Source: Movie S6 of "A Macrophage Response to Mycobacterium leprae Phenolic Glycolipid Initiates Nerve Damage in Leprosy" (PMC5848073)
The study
The authors inject M. leprae, or the related M. marinum with or without an M. leprae surface glycolipid (PGL-1), into transparent zebrafish larvae, and image bacteria, macrophages and myelin to study the early stages of nerve injury in leprosy.

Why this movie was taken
It is the M. leprae member of a set of time-lapses that also covers uninjected, PBS-injected and M. marinum-injected larvae. A live mbp:eGFP-CAAX;mpeg1:Brainbow larva was injected in the spinal cord with M. leprae at 4 days post-fertilization and imaged immediately by confocal microscopy for 12 h. Green: myelinating membrane of glia, shown as fluorescence. Red: macrophages, shown as transparent computer renderings so that bacteria inside can be seen. Cyan: rendered M. leprae. Single panel; the white circle marks the injection site, and arrows are author annotations. Imaged volume 200 × 95 × 50 µm, centred on the injection site; scale bar 10 µm. The timecode is relative; the frame interval is not stated.

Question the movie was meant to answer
What do macrophages and bacteria do in the spinal cord during the first hours after injection, and where are they relative to the myelin?

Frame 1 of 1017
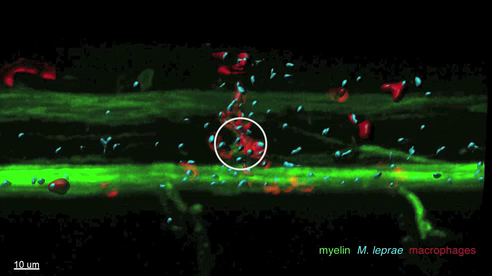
The spinal cord of this larva is still building its myelin. Oligodendrocytes wrap axons in long tracts, and mbp:eGFP-CAAX marks their membranes: a strong ventral tract and a fainter dorsal one, with a darker zone between that probably holds mostly neuronal cell bodies and unmyelinated neuropil. The branches leaving ventrally are probably Schwann cell myelin on motor nerves. Macrophages normally patrol tissue and clear debris and microbes; mpeg1 also marks microglia, so resident and recruited cells cannot be separated here.

The experiment asks who picks up M. leprae and whether the bacteria, or the cells carrying them, settle on myelin. M. leprae is non-motile and takes about two weeks to divide in other hosts, so over 12 h any directed travel should mean transport by host cells, and growth should be negligible.

Macrophages have already gathered at the injection site and in a column running dorsally from it, probably along the needle track, with bacteria among them. Many other bacteria lie scattered along the cord with no macrophage around them, so uptake looks incomplete. One rounded macrophage at the ventral tract appears to hold a bacterium. Both tracts run continuously, without an obvious gap, though overlap in this projection does not prove contact with myelin.

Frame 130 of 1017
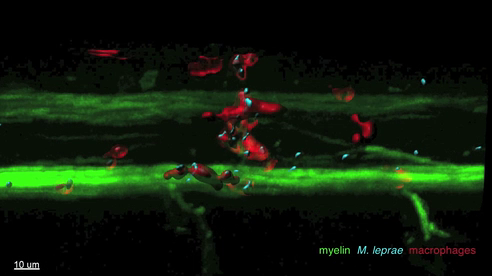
Macrophages are sweeping up the scattered M. leprae, so the incomplete uptake of the first frame was an early stage. Most lone bacteria along the cord and dorsal to it have disappeared, leaving only a few, mainly caudal or rostral to the injection column, while many of those remaining lie within or against macrophages. Phagocytosis is the likeliest cause. Drift out of the volume or loss in rendering could contribute, but digestion this fast is unlikely given the tough mycobacterial wall.

One elongated macrophage, marked by the authors' arrow, carried bacteria beside the dorsal tract. A similar loaded cell then joined the column and shortened, probably the same cell crawling inward, perhaps toward wound or bacterial signals. Another macrophage between the tracts barely moved, so not all are recruited.

Macrophages, some with bacteria, now stretch along the ventral tract. Both tracts remain continuous: proximity to myelin has not produced visible damage.

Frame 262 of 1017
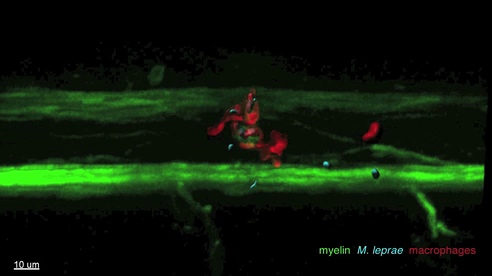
Macrophages are now moving *M. leprae* out of the injection site, into it and along both tracts. The loaded macrophage that had joined the column stretched rostrally along the dorsal tract, up to about 60 µm long, and crawled out of view about 100 µm away with bacteria inside. Near the end, another loaded macrophage entered from rostrally, just dorsal to the ventral tract, and reached the column. Export is therefore seen directly, and explains part of the fall in visible bacteria without killing. A third carrier passed along the ventral tract beneath the column and continued caudally, so both tracts probably serve as corridors that bring non-motile bacteria close to myelin.

The column's cells repeatedly stretched dorsally, bacteria among them, then compacted into a smaller, still-infected cluster. The dorsal cells disappeared, either by joining it or leaving. The macrophage between the tracts extended toward a lone bacterium and withdrew without clearing it, so contact need not mean uptake.

One bacterium stayed put at the ventral tract after the macrophage around it disappeared. Two more look uncovered where a macrophage was shown moments earlier, so intermittent loss of macrophage rendering is likelier than release. Both tracts remain continuous.

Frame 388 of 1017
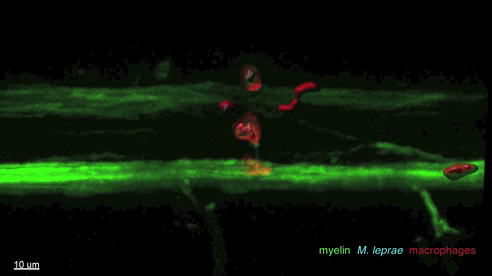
The infected macrophages have split into two behaviours: some hold *M. leprae* in place, others keep patrolling. The column separated into a rounded dorsal cell and a larger, possibly multicellular group between the tracts; both stayed put with bacteria while changing shape, perhaps retained by wound or bacterial cues. A third loaded macrophage stretched from beside this group across the ventral tract to its ventral edge, then moved caudally within the tract's outline, so it probably passed between or around the myelinated fibres. Other loaded macrophages stretched along the same tract, and one now lies near its caudal end.

Bacteria on the caudal tract looked bare, then enclosed, then bare again over successive moments. Repeated release and uptake at that pace is unlikely; a carrier whose rendering drops in and out fits better. The long-stationary macrophage is missing now, but the elongated cell at the dorsal tract was already there beside it moments earlier, so that cell is a newcomer.

The ventral tract remains continuous, but the column's separation uncovers a dim patch in the dorsal tract. This stretch began about as bright as the tract caudal to it and is now clearly dimmer, so it has lost mbp signal. Delayed degeneration after needle injury or macrophage-driven myelin loss could explain it; shading by the cells lying over it cannot yet be excluded.

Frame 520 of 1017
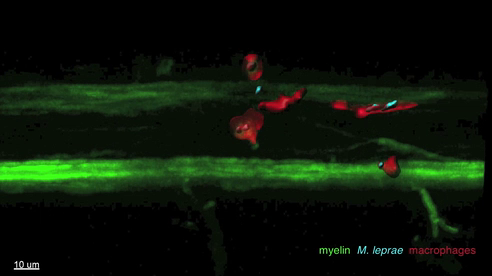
The two behaviours persist: one infected group stays at the injection site while other macrophages carry *M. leprae* to and from it. The dorsal cell and the group between the tracts held their places with bacteria inside, the group sending out and withdrawing protrusions. A small macrophage beside the column carried bacteria away: they looked bare for one moment, then travelled rostrally at a macrophage's edge, alongside a second cell, to the ventral tract about 50 µm away. The carrier lay across the tract, sometimes within its outline, before leaving view. What seemed to be release was therefore probably transport.

Traffic also ran the other way. A loaded macrophage beneath the injection site crawled about 60 µm caudally along the ventral tract, at roughly 4 to 5 µm per minute, while loaded macrophages entered from caudally and stretched rostrally along the lower edge of the dorsal tract. Another bacterium now lies bare between the dorsal cell and the central group; it was probably dropped or exposed there, since *M. leprae* cannot crawl.

Myelin shows no new loss along the routes the carriers used. The dim patch in the dorsal tract has become fainter without widening. The dorsal cell has moved off it, so shading by an overlying macrophage no longer explains it; gradual myelin loss at the wound fits better.

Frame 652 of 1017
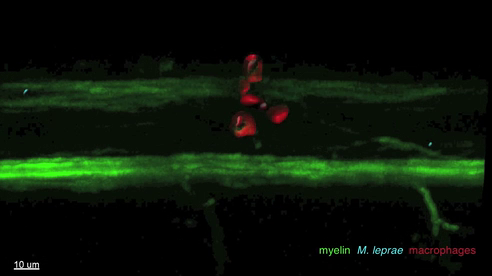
Host cells keep moving *M. leprae* through the cord, while infected macrophages hold their positions at the injection site. The loaded macrophage left the lower edge of the dorsal tract, and a bacterium-carrying cell, possibly the same one, appeared between the tracts before its bacteria looked bare. Along the rostral dorsal tract, apparently bare bacteria and a small macrophage took turns on one back-and-forth path more than 50 µm long while the myelin stayed still. A non-motile microbe cannot do that alone, so a macrophage hovering near the limit of detection probably carried them, though a neutrophil is possible. In later *M. marinum* infection, mpeg1 reporters do dim in infected macrophages (PMC4596833). "Bare" is therefore weak evidence of release, including for the bacterium I earlier called dropped, which has since disappeared.

The central group withdrew its ventral protrusion. A small macrophage left it, rested against the dorsal edge of the ventral tract for about 40 minutes, then returned. Several macrophages now line up dorsoventrally, so the site still attracts or retains them.

The ventral tract is empty of visible cells and bacteria, and its myelin remains continuous, so these visits left no visible damage. The dorsal tract keeps losing signal at the injection site, leaving a weak bridge between brighter flanks.

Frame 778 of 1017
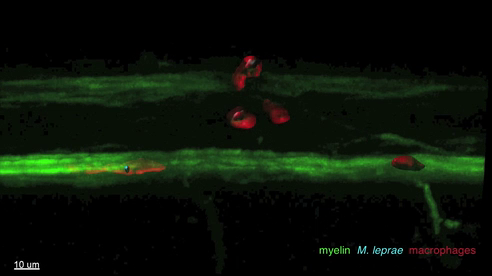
Macrophages have returned to the ventral tract, where one shuttles back and forth and another again carries *M. leprae*. The first appeared beneath the injection site, reached the motor nerve branch about 50 µm caudally, came back, and repeated shorter trips before lying caudally now. A bacterium touched one of its protrusions on the way, so it may not be free of bacteria. A loaded macrophage then appeared rostrally, drew back toward the rostral edge and advanced caudally, its spread body narrowing into a thin spindle with a bacterium still inside. Myelin signal overlaps its outline, so it may be squeezing between fibres or lying behind them; either way, this stretching suggests the axon bundles guide migration.

At the injection site, two infected macrophages held their places. A small bacterium-bearing cell touched a third macrophage's dorsal tip, elongated caudally and probably reappeared about 60 µm away on the dorsal tract, then left view, so the wound still exports bacteria. The third macrophage then rounded up.

Near the rostral dorsal tract, a macrophage with a bacterium visited briefly; the apparently bare one nearby changed position, then vanished, again suggesting hidden carriers. No lone bacteria remain visible. The ventral myelin stays continuous around the moving cells, but the dorsal tract now has a gap about 15 to 20 µm wide at the injection site, where its signal has almost reached background.

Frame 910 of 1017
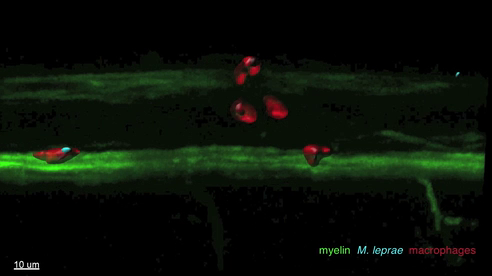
The patrolling macrophages are moving both ways along the ventral tract, so the axon bundles seem to guide their path without setting a direction. The caudal macrophage kept shuttling within a stretch of about 35 µm, usually reversing every 10 to 20 minutes; this looks like local patrol rather than directed travel. No bacteria were visible on it, though an opaque cell could hide them. The spindle-shaped carrier made larger trips: it drew back rostrally, then advanced caudally until a long, thin macrophage with two bacterial clusters lay beneath the injection site, probably the same cell.

Bacteria next appeared bare about 45 µm farther rostral, then within a macrophage there, bare again midway, and now in a macrophage at the tract's rostral upper edge. Non-motile *M. leprae* probably made these trips inside one cell that was only intermittently rendered, though the fastest step leaves a second carrier possible.

At the injection site, two macrophages held position while the third stretched caudally to about 25 µm, then withdrew, suggesting local probing. A lone bacterium appeared near the caudal dorsal tract and has stayed there, so clearance is not complete; a hidden carrier may have brought it.

The ventral tract shows no local loss after this traffic. The dorsal gap at the injection site persists between flanks that still carry myelin signal.

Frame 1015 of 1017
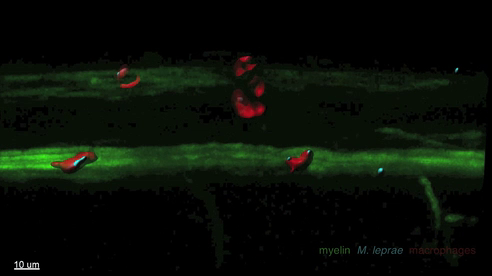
By the end of the movie, macrophages are still shuttling *M. leprae* along both tracts while an infected group holds the injection site. Rostrally on the ventral tract, bacteria left their visible macrophage, appeared bare about 35 µm caudally, shifted farther, then were back rostrally in a spread macrophage. Such a round trip by a non-motile microbe again favours hidden carriers, although different bacteria could be involved.

The caudal ventral macrophage proved to be carrying bacteria. One showed inside it, and when the cell's outline dropped out, a bacterium remained at the same place. After the cell stretched caudally and withdrew, a bacterium lay near where its caudal end had been and stayed put for about 40 minutes while the cell moved off. It was probably left behind on the tract, though the cell may only have exposed it. The macrophage itself now shows bacteria at both ends.

The third macrophage left the injection site as one appeared along the dorsal tract just rostrally; that cell then vanished as another rejoined the group, probably one excursion and return. A loaded macrophage also entered along the rostral dorsal tract.

Myelin along the traffic routes shows no local loss, so brief contact or proximity precedes any visible damage there. At the injection site, where infected macrophages stayed for hours, the dorsal tract remains interrupted; that association does not separate their effect from the needle's.

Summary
The larval spinal cord hosts two macrophage behaviours: some cells stay at the injection wound and others patrol along the myelinated tracts, carrying *M. leprae* to and from it. If the movie spans 12 h evenly, each time point is about 4.5 min and lasts six frames; the picture pauses over frames 29–92, where no time passes.

At the start (frame 1), macrophages already formed a column at the injection site, while roughly 70 *M. leprae* lay apart from any visible macrophage. By frame 130 (about 50 min) about a dozen lone bacteria remained, and by frame 262 (2.5 h) only a few, probably through phagocytosis and export; loaded macrophages were already leaving and entering along the cord. From about frame 388 (4 h), infected cells held the injection site, sometimes losing or regaining neighbours, while others crawled along both tracts at up to roughly 5 µm per minute. One carrier became a thin spindle within the ventral tract's outline (frame 778, about 9 h), and macrophages there shuttled both ways until the end.

At the end (frame 1015, about 12 h), infected macrophages lay on both tracts and two lone bacteria remained. The ventral tract stayed continuous. The dorsal tract, continuous at first, slowly lost its myelin signal at the injection site and ended with a gap about 15–20 µm wide.

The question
Macrophages take up most *M. leprae* within the first one to three hours. Some hold infected positions at the injection site, and others move through the cord with bacteria, bringing them beside or onto myelinated tracts. Frames 1, 130 and 262 show the loss of lone bacteria, and frames 520, 778 and 1015 show carriers along the tracts, but projected overlap cannot prove contact with myelin. Passing carriers left no visible local loss; the one local gap lies at the wound, beside the infected cells that stayed. In the PBS larva, macrophages also gathered at the wound but had mostly left by about 6 h, with brief later visits; in the *M. marinum* larvae, with or without PGL-1, some stayed to about 12 h. With one larva per condition, lasting retention fits the presence of bacteria, not *M. leprae* or PGL-1 in particular.

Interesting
1. The dorsal tract at the injection column began about as bright as the myelin caudal to it and faded almost to background by about 9 h, while that neighbour kept about half its signal above background. General fading occurs in the other larvae too, so bleaching explains the overall decline but not the gap. The PBS and *M. marinum* larvae show a shallower dip at the wound, so needle injury probably contributes; macrophage-driven loss could add to it. The infected central group also shows signal in the myelin channel that a nearby macrophage lacks (frame 457), which could be engulfed myelin or autofluorescence. I am confident of the fading, not of its cause. Several larvae per condition, with an axon marker and macrophage depletion, would test this.

2. Apparently bare, non-motile bacteria and macrophages took turns on the same back-and-forth paths (frames 535–613 and 865–1015). Macrophages near the rendering limit, or neutrophils, may carry them. I am moderately confident, because linking bacteria between time points is uncertain. A neutrophil reporter and the raw macrophage signal would reveal carriers.

3. A patrolling macrophage on the caudal ventral tract seems to have left a bacterium behind (frames 961–1015), which then stayed put for about 40 min. If real, patrol could seed bacteria onto tracts as well as clear them. My confidence is low to moderate, because a dim second cell could hold it. Faster three-dimensional imaging with a glial membrane marker, followed by electron microscopy, could show what holds the bacterium.

